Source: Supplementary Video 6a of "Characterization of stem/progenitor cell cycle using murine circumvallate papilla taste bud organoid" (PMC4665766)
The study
The authors grow three-dimensional organoids in Matrigel from the circumvallate papilla (taste bud-bearing tissue) of the mouse tongue, and use fluorescent reporter mice and live confocal imaging to study proliferation, cell cycle duration and cell movement in them.

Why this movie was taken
Another reporter used in the study, FUCCI2, loses its fluorescence around cell division, so daughter cells cannot be followed with it. Here the organoid comes from an H2B-EGFP transgenic mouse: histone H2B fused to EGFP labels the chromatin, so nuclei are green. It was grown in medium with Wnt, R-spondin, EGF and Noggin; no other treatment is stated. Single panel: a 3D reconstruction (Imaris) of confocal z-stacks (x20 objective), shown in a box with a grid. One stack every 5 min; printed clock (h:min:s) from 0:00:00 to 15:50:01. Scale bar 50 µm. The smaller green object at the left is not explained.

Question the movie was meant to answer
Where in the organoid do cells divide, when, and how do the cells and their number change over time?

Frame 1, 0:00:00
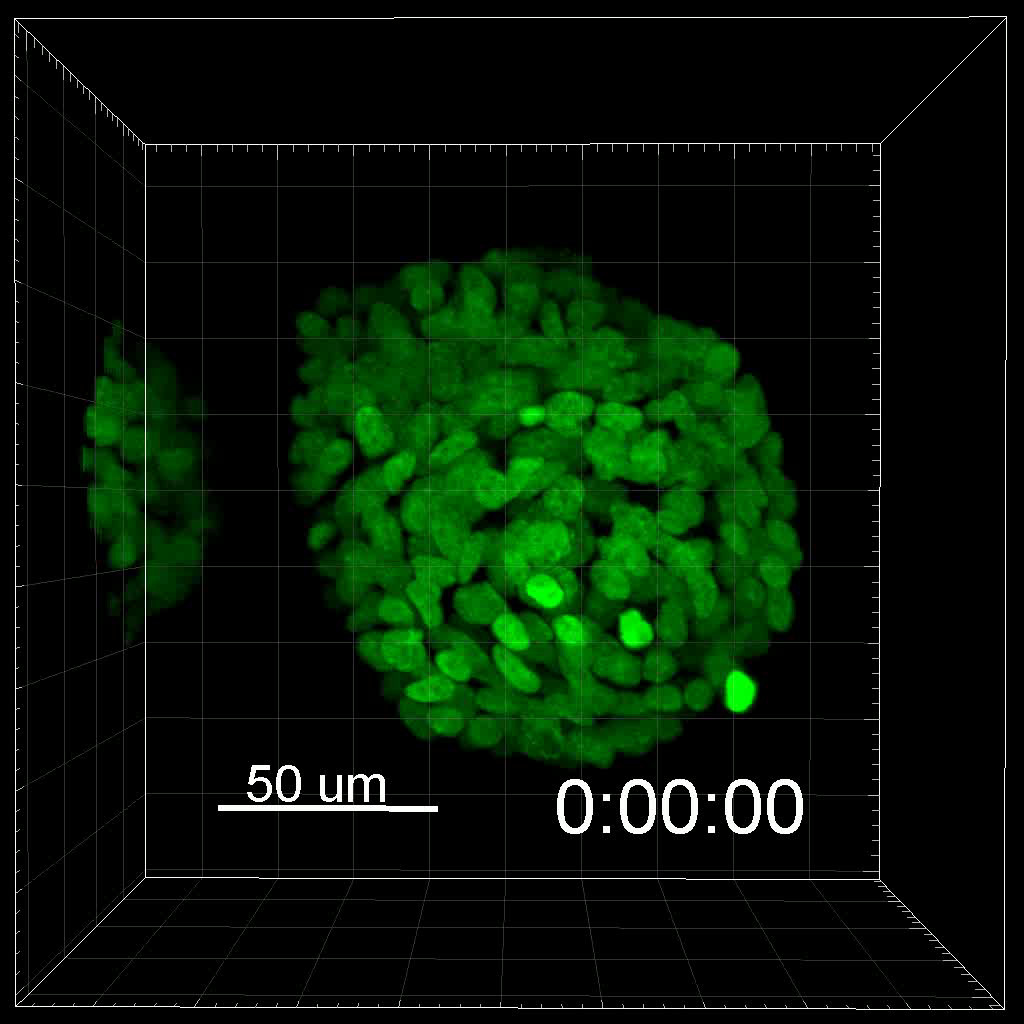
This organoid is a ball of tongue epithelium, grown from stem/progenitor cells of the circumvallate papilla, the tissue that normally keeps replacing short-lived taste cells and the surrounding keratinocytes. Wnt and R-spondin sustain progenitor self-renewal and EGF drives proliferation. Noggin blocks BMP signals; in taste organoids it supports both proliferation and taste-cell formation (PMC5479815), so division should be frequent without excluding differentiation. In other work on lingual-epithelium organoids, cycling cells lie mostly at the outer edge and differentiated cells inside (PMC4783902); whether that holds here is what the movie can test. H2B-EGFP sits in nucleosomes and stays on the chromosomes through mitosis, so a mother cell can be followed into its two daughters.

At the start the organoid is already a multicellular mass roughly 110–120 µm across, packed with nuclei. Most are oval with dim, mottled chromatin, as expected in interphase, and many near the rim lie flattened along the surface. The dark gaps between them are probably unlabelled cytoplasm, though a small lumen can't be excluded. A few nuclei are compact and much brighter, including one at the very edge. Their chromatin may be condensed for mitosis or shrunken in a dying cell; splitting into two within about an hour would indicate mitosis, while persistence or fragmentation would suggest death. No clear anaphase pair is visible yet.

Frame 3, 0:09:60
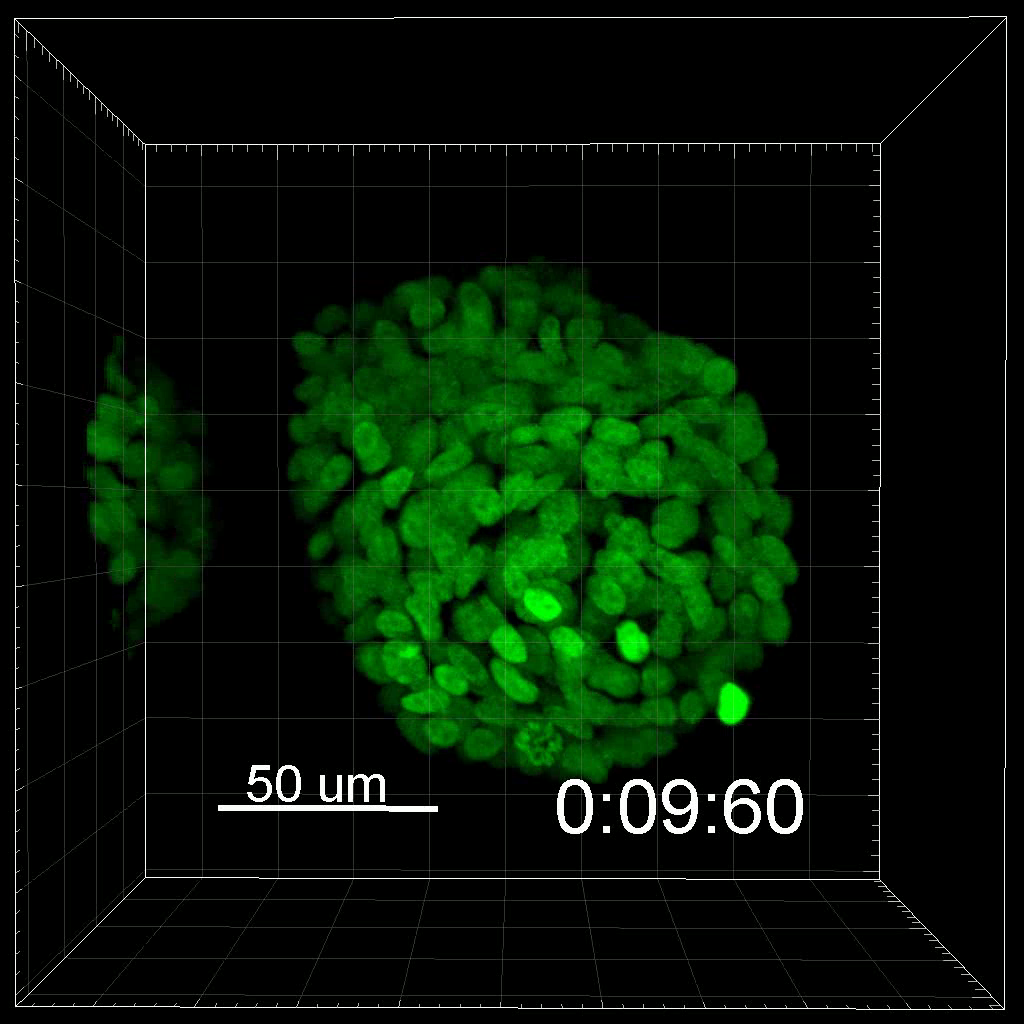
A cell in the outermost layer is entering mitosis, the first clear division in this organoid. Its chromatin was only faintly textured at the start. Within five minutes it had resolved into separate threads, and by ten minutes these form an open rosette about 10 µm across. Condensin-driven compaction would produce such threads. The ring with a paler centre suggests prometaphase, with the nuclear envelope gone and chromosomes gathering around a spindle seen roughly end-on, though late prophase is possible because neither envelope nor spindle is labelled. The position fits proliferation at the periphery, but one cell cannot establish the pattern.

This cell is no brighter than its interphase neighbours, so thread-like texture marks mitosis here better than the brightness I stressed earlier. The brightest compact nuclei, including the one at the edge, stay smooth and undivided. Dying cells or high H2B-EGFP content are becoming likelier explanations, but ten minutes is too short to exclude mitosis.

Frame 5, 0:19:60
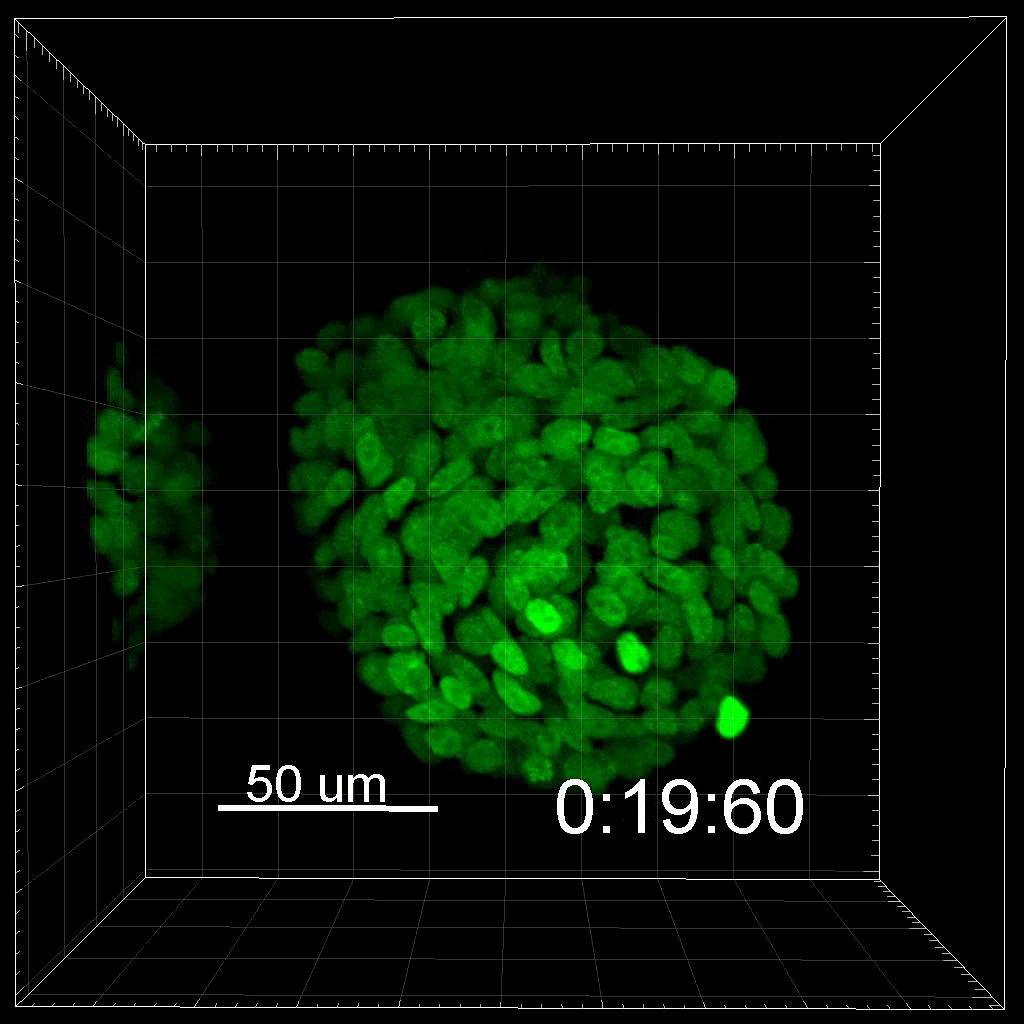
The mitotic cell in the outer layer is moving its chromosomes past the rosette stage. The ring first loosened into uneven clumps, then gave way to a compact patch about 6–7 µm across, slightly farther outward than the organoid's overall drift explains. A fainter patch lies about 8–9 µm inward, with the former ring centre roughly between them. They could be sister chromatid sets pulled apart in anaphase, after separase cuts the cohesin joining them. However, the inner patch could be a neighbouring nucleus, and the compact one a metaphase plate seen obliquely, so division is not yet proven. Two reforming, similar daughter nuclei would settle it.

The two brightest inner nuclei keep their outlines and show darker internal spots, probably nucleoli. That corrects my description of them as smooth and favours interphase nuclei rich in H2B-EGFP over dying ones. The bright nucleus at the edge remains compact, featureless and unresolved.

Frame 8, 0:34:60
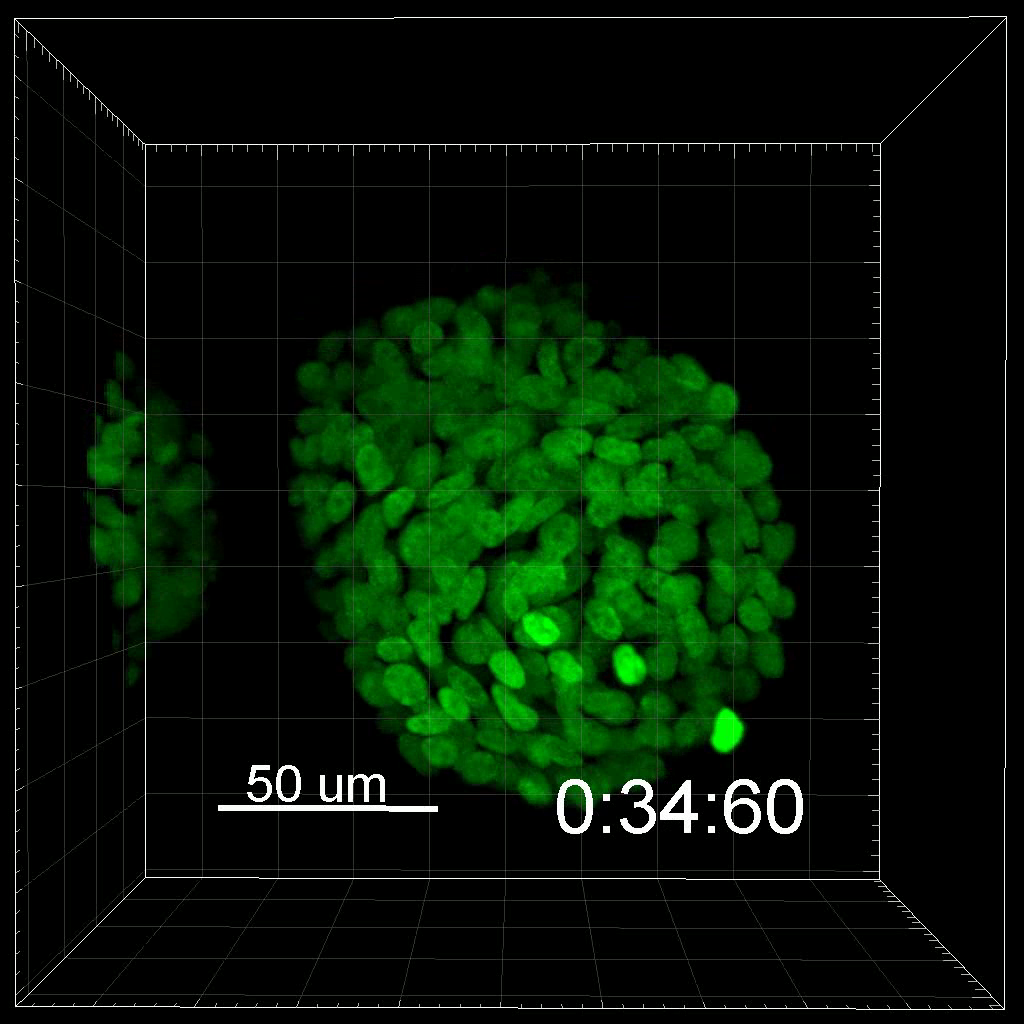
The outer-layer cell appears to be finishing mitosis. By 0:24:60 its clumped chromatin has drawn into a compact patch at the rim, and over the next ten minutes this becomes a smooth oval about 6 µm long. Chromosomes decondensing inside a new nuclear envelope would explain that change, roughly 25–30 minutes after threads first appeared. A similar nucleus lies about 10 µm inward and may be its sister, but it overlaps other nuclei, so two daughters remain unproven.

A second, clearer division takes place in the smaller object, apparently a neighbouring organoid. A chromatin bar, consistent with a metaphase plate seen side-on, is replaced within five minutes by two parallel bodies. They lie about 8 µm apart at 0:24:60 and 11 µm apart at 0:29:60, as expected when spindles separate sister chromatids in anaphase. By 0:34:60 one is faint, while the other is dimmer but still distinct, fitting decondensation.

Elsewhere the nuclei shift together by a few micrometres, keeping their neighbours, so this is drift rather than cell migration. The very bright edge nucleus stays undivided, making mitosis less likely there.

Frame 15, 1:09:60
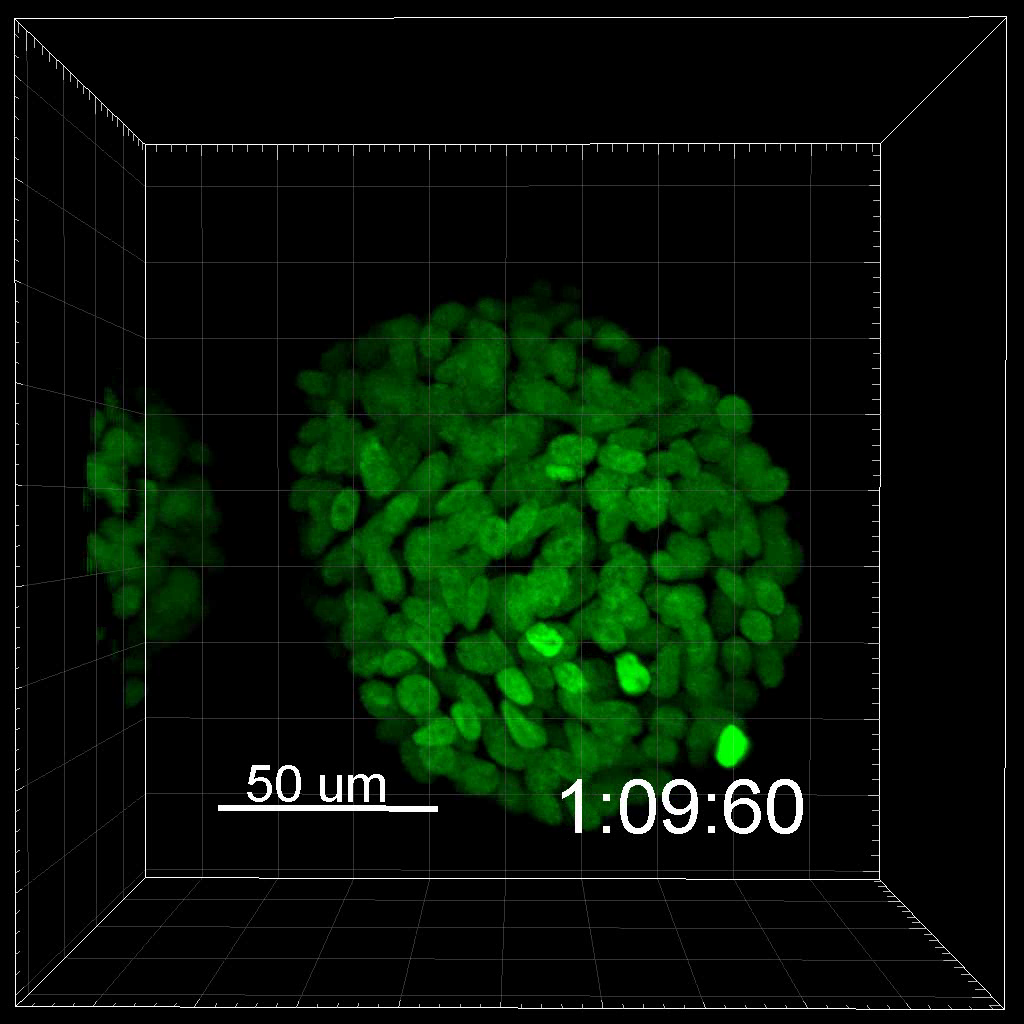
A cell at the organoid's rim completes the first clear division here. Its nucleus shows a sharply lined border at 0:39:60, probably prophase, and its chromatin is in thick clumps by 0:44:60. At 0:54:60 two sister sets lie about 8 µm apart, widening to 10 µm by 0:59:60, so chromosomes went from clumps to anaphase in about ten minutes. Both are rounder and dimmer by 1:09:60, as re-forming daughter nuclei would be. The spindle points roughly from rim to centre, so in this projection one daughter stays at the surface and the other lies about one cell deeper.

Away from the rim, a patch of chromatin looks granular around 0:59:60, and by 1:09:60 a bright bar about 8 µm long lies beside an intact oval nucleus. It could be a metaphase plate or one sister set in anaphase. It need not be deep: in this 3D projection, cells on the near surface overlie the centre, so calling the two bright nuclei "inner" was premature. In the smaller organoid, another cell's chromatin opens into thick threads by 0:59:60, suggesting prometaphase.

The bright edge nucleus hasn't split or fragmented in 70 minutes, which argues against normal mitosis. Its signal saturates, so its internal texture can't be read; arrest or a dying, condensed cell remain possible.

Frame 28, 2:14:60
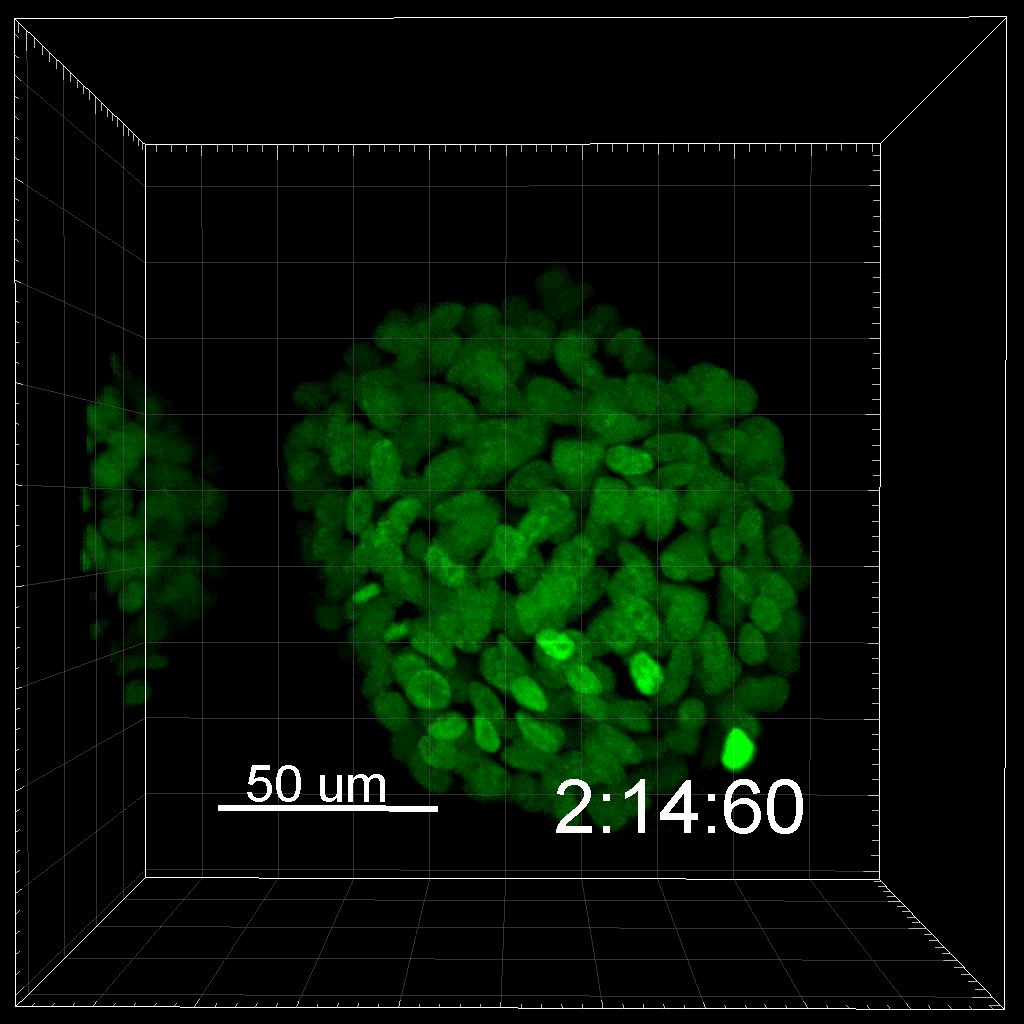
A cell near the organoid's flank gives another clean division, this time along the surface. At 2:04:60 its chromatin forms a single short patch, probably a metaphase plate. Ten minutes later, two thin parallel bars, each about 6 µm long, lie roughly 11 µm apart on either side of that position. This is what late anaphase looks like: cohesin has been cut and the spindle has pulled the sister chromatids apart. Unlike the division at about 0:55, the spindle axis runs roughly along the rim, which would leave both daughters in the outer layer, though the projection hides any tilt in depth. Divisions deeper inside would be harder to see.

A neighbouring cell a little farther from the rim follows close behind. Its chromatin opens into a ring of thick threads at 2:04:60, as in prometaphase, and has drawn into a compact oblique band by 2:14:60, probably a metaphase plate.

The bar seen at 1:09:60 is gone by 1:19:60. Anaphase and decondensation could explain that, but no daughters can be picked out. In the smaller organoid, the threaded chromatin is followed by two bodies about 10 µm apart at 1:14:60, probably sisters.

The edge nucleus remains compact and undivided after 2 h 15 min, so ordinary mitosis is now very unlikely. The other two bright nuclei also persist, supporting interphase.

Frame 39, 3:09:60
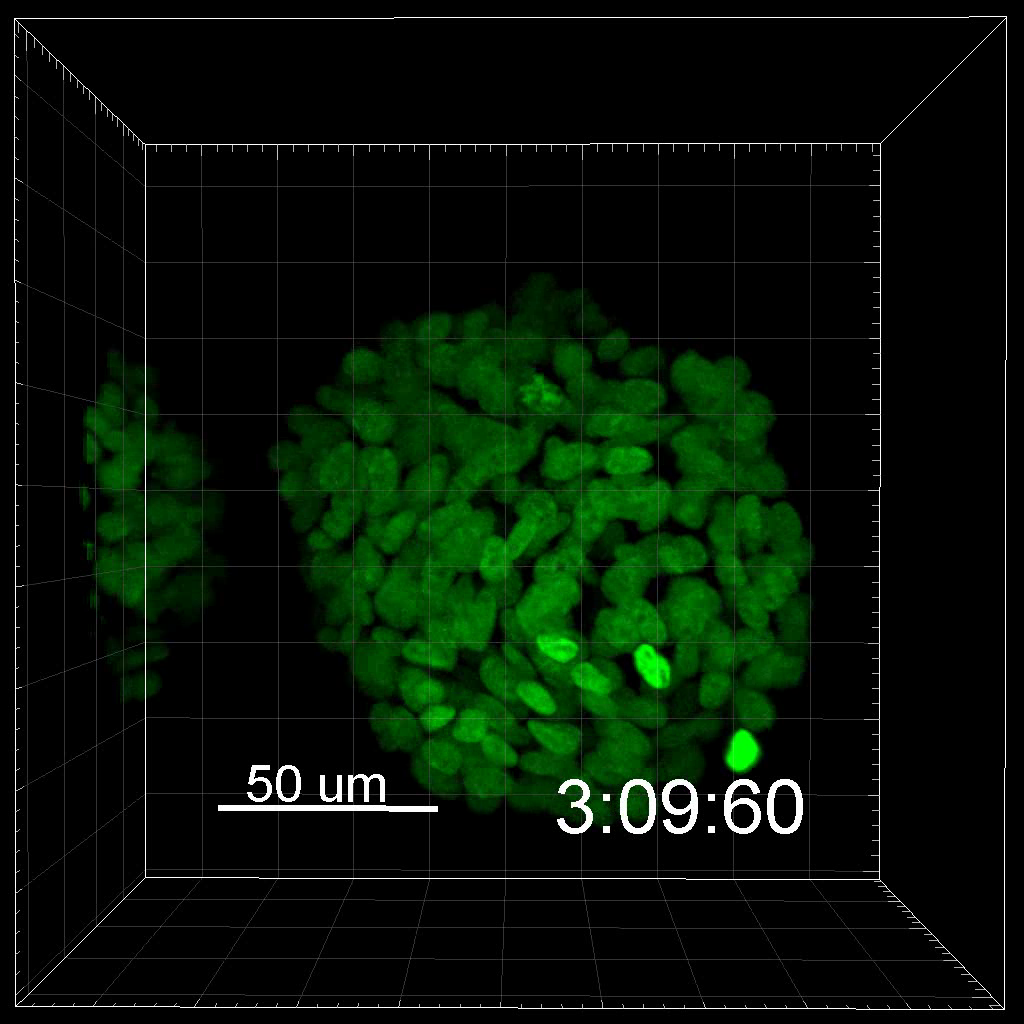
Several cells are in mitosis almost together, so the progenitor pool is dividing steadily but not in unison. Near the flank, the banded chromatin gives way within five minutes to two parallel bars about 11 µm apart at 2:19:60 and 13 µm at 2:24:60, a clear anaphase; both fade by 2:29:60. Toward the upper middle, another cell's chromatin is already in threads by 2:29:60. By 2:49:60 two bars lie about 14 µm apart there, so threads, alignment and separation together took about 20 minutes.

A large nucleus lower on the flank was slower to commit. It held a rim of chromatin until 2:39:60, perhaps prophase chromosomes lining an intact envelope, then became a rosette of thick threads by 2:49:60 and a compact patch by 2:59:60. A second cell, on the rim facing the smaller organoid, passes through the same ring and rosette stages at almost the same time. Neither has daughters that can be identified. At 3:09:60 another cell, toward the top, shows spiky chromosome arms, suggesting prometaphase.

In the smaller organoid, two short bars about 9 µm apart at 2:34:60 are probably another anaphase. The main organoid's mitoses are not confined to the visible rim, but they may still lie in the near-surface layer, so the peripheral pattern remains untested. The bright edge nucleus is still undivided.

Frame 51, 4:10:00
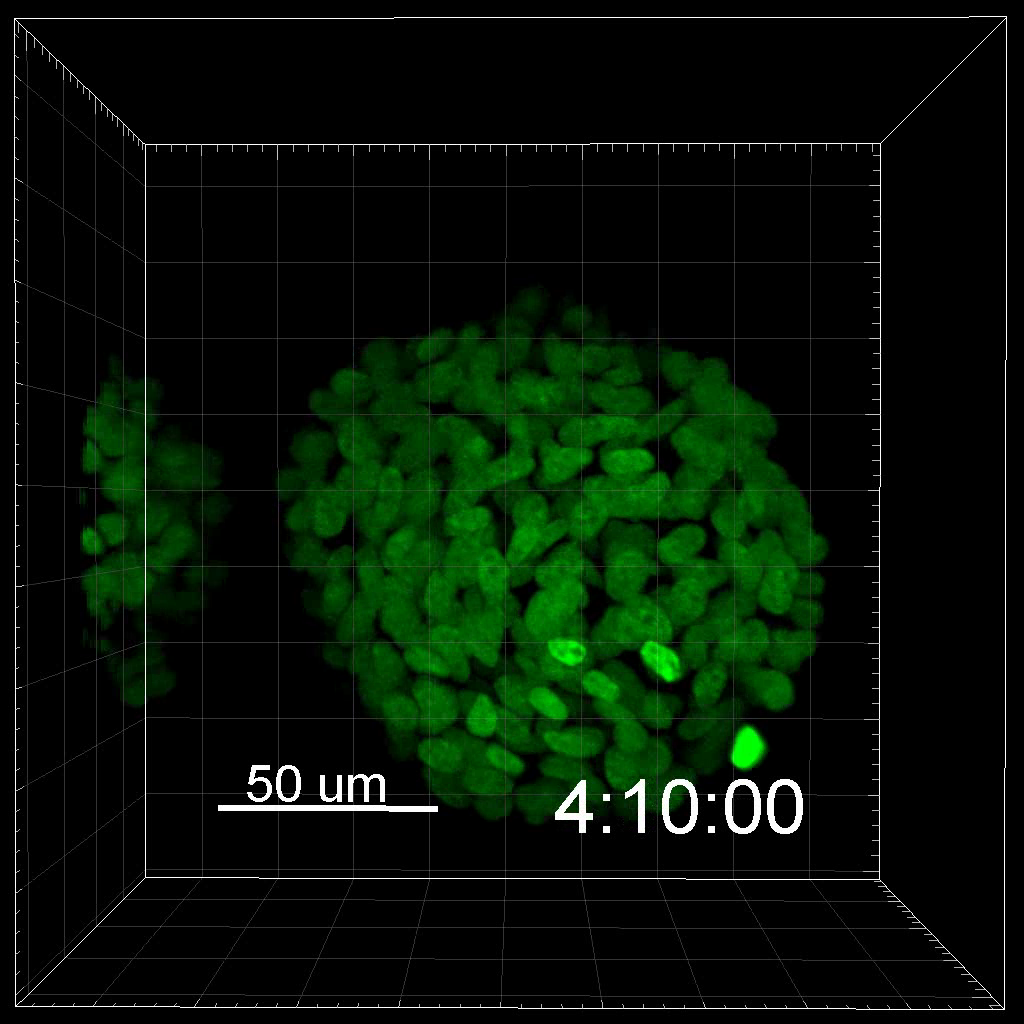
Two neighbouring cells toward the top of the organoid pass through mitosis about 20 minutes apart, and only one shows a readable outcome. The cell with spiky chromosomes opens into a rosette by 3:19:60, supporting prometaphase, then becomes a rounder, smoother patch by 3:39:60. Its sister sets can't be distinguished; they may have separated along the viewing direction.

The neighbour's chromatin turns granular at 3:29:60 and draws into a compact band by 3:39:60, probably a metaphase plate. At 3:44:60 two compact bodies already lie about 10 µm apart on either side of that site, and they reach 12 µm by 3:49:60, as expected in anaphase. First threads to separated sisters thus took about 15 minutes. Both fade over the next 10–20 minutes, consistent with chromatin decondensing in new daughter nuclei. Neighbouring timing could reflect shared ancestry, but chance would also explain it.

The organoid's diameter barely changes, so a few added cells do not yet measurably enlarge it. The bright edge nucleus remains undivided.

